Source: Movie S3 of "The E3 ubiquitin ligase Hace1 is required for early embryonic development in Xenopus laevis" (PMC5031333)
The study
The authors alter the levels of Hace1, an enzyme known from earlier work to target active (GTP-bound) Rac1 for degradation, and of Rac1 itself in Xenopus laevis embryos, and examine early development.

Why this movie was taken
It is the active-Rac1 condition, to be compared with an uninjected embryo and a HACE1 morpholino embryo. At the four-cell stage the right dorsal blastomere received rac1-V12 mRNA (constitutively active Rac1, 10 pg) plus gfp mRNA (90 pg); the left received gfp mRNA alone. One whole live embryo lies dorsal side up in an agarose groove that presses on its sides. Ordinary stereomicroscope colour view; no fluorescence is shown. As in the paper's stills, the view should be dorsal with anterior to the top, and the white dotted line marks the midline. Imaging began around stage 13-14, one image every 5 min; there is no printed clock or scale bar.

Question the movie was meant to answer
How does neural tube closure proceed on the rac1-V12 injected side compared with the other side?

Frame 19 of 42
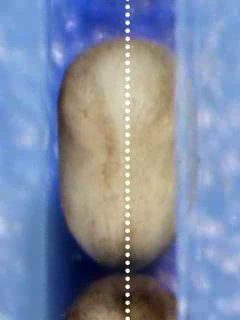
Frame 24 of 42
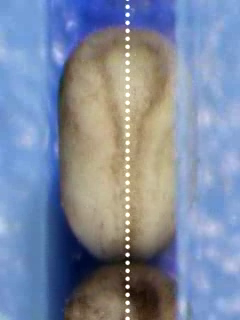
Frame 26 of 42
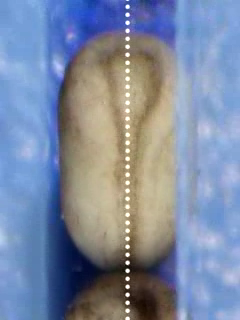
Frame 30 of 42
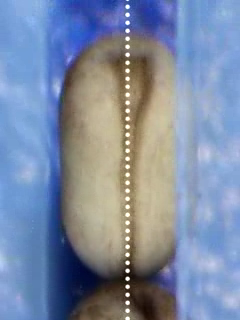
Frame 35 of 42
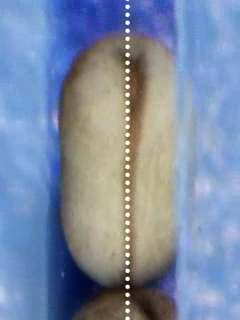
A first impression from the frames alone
The rac1-V12 lag is regional: the trunk border catches up, the head fold keeps its offset. Seen: by frames 23-24 the two trunk borders lie about equally far from the marked midline, while the injected head fold is clearly more lateral and bowed. The head seam stays on the injected side to frame 42, tapering into a nearly central trunk seam. Inference: the brain plate may depend more on timely Rac1 switching, the trunk may be rescued by continued convergent extension, or the head may simply contain more mRNA. Head turning, the drawn midline and pressure on the injected flank are alternatives.

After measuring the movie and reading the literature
Brain seam closes off-centre; trunk seam stays central
In the one filmed frog embryo with overactive Rac1 on its right side, the future brain closes along a line shifted towards the injected side while the trunk closes near the drawn midline; once both brain folds can be traced, the injected one does not catch up, so the lasting offset looks more like a displaced seam than a delay.

What cannot be tested comes first. There is one rac1-V12 movie, with no notochord, no fluorescence, no gfp-only or side-swapped embryo, and a right flank cut off by the agarose. The cause of the asymmetry is therefore untested.

The geometry is real in that 1 embryo. At frame 24 the head folds lie 26 px left and 41 px right of the dots at row 80; trunk folds at rows 160-200 lie 14-16 and 15-17 px away. At frame 42 the head seam spans -1 to +18 while the trunk seam is nearly central.

Is it a lag? A lagging fold should catch up, bringing the point midway between the folds back to the line. It does so in 0 of 7 head rows between frames 24 and 42, and drifts 0.5-3.5 px further right. The same test shows recovery in 7 of 7 rows of the HACE1 morpholino embryo, where the injected fold arrives late. The uninjected embryo stays within a few pixels in its well-traced head rows. So the late head offset behaves like a displaced plate and seam.

Evidence against that reading: tissue on the injected side moves more slowly before frame 24 in both trunk and head, and slightly more slowly in the head to frame 33. In the trunk the gap narrows by frames 25-29, although it widens again at 29-33. Roll to the right would give the same difference, so I measured compression within each half, which roll should affect less. The injected trunk half is less compressed at frames 7-15 and more thereafter, as a delay would predict. But the uninjected trunk also shows left-biased compression in 5 of 6 intervals, so the early bias is not specific. Trunk "catch-up" remains possible, not shown.

The source paper measures exactly the head offset. Fig. 4c places its arrows at head level and outlines a nearly symmetric trunk; Fig. 4b still shows the off-line seam at 120 min; Fig. 4d plots 11 embryos at one time. The text calls it a delay and does not compare regions. Fig. 6h shows only later embryos. Head and trunk are known to close by different mechanisms in normal frogs, and mouse Rac1 loss affects spine more often than head, but neither shows a brain-specific need for Rac1 switching here.

Verdict: pattern confirmed and largely already drawn in the paper; brain-specific Rac1 dependence not supported. What is left is a caution, from one embryo of each kind: a single distance from a straight line cannot separate a delayed fold from a displaced seam. Re-measuring the paper's 11 embryos from the final seam or notochord would decide it.

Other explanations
1) Real early lag at both levels; trunk recovers, head seam fixed off-centre because the left fold travels further. For: early flow and the reversal of trunk compression, and the paper's group result in 11 embryos (Fig. 4d). Against: roll mimics the flow difference; the uninjected embryo has left-biased trunk compression and sideways head drift (0.47 vs -0.07, frames 28-32). ~30%.
2) Brain plate specifically more dependent on Rac1. For: head and trunk close by different mechanisms in normal frogs. Against: early slowing is in the trunk too, and the head offset does not behave as a recovering lag (0 of 7 rows). ~6%.
3) More mRNA in the head: no GFP shown, untestable. ~4% as sole cause.
4) A wider head plate magnifying a uniform fractional lag: contributes, but the normalised offset is still larger in the head.
5) Right-wall pressure: part of the leading account, cannot be isolated; right flank hidden in every frame checked.

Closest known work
Nearest: PMC5031333 (source, opened). Same experiment and the head-level offset measured; it lacks a trunk measure, time course and seam-based reference. Left as new: only that the offset in this one embryo does not recover while that in the HACE1 MO embryo does.
PMC9340557 (opened, passages): normal Xenopus closure, convergent extension restricted to posterior plate, apical constriction later throughout; includes unilateral Itgb1 MO; passages read did not concern Rac1.
PMC9010020 (opened, passages): anterior and posterior cells constrict to different degrees and by different mechanisms; Shroom3 and N-cadherin, not Rac1.
PMC4846376 (opened, passages): mouse Rac1 loss with Grhl3Cre, 89% spina bifida, 25% exencephaly; loss not gain, other species.
PMC5438870, PMC8452869: seen only as search abstracts. No frog report of a head-restricted active-Rac1 offset came up in five searches, which is not proof of absence.

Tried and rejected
Body edge as midline reference: right side cut off at x~175. Anterior tip: 124.5-129.5, blunt and clipped. Faint line at x~190-195 as hidden flank: suggestive only. Flow zero-crossing as notochord substitute: 95-148 in the head, too noisy. First HACE1 MO right-edge traces in rows 85-140 and some uninjected edges (row 60, early row 130) followed the wrong edge; rows 60-90 of HACE1 MO were retraced with the start constrained to the visibly lateral fold, which gives a smaller starting offset at row 70 (9 at frame 54) than the first trace (20 at frame 51), so early size is uncertain but the direction is the same. Bootstrap intervals reflect rows within one embryo only.

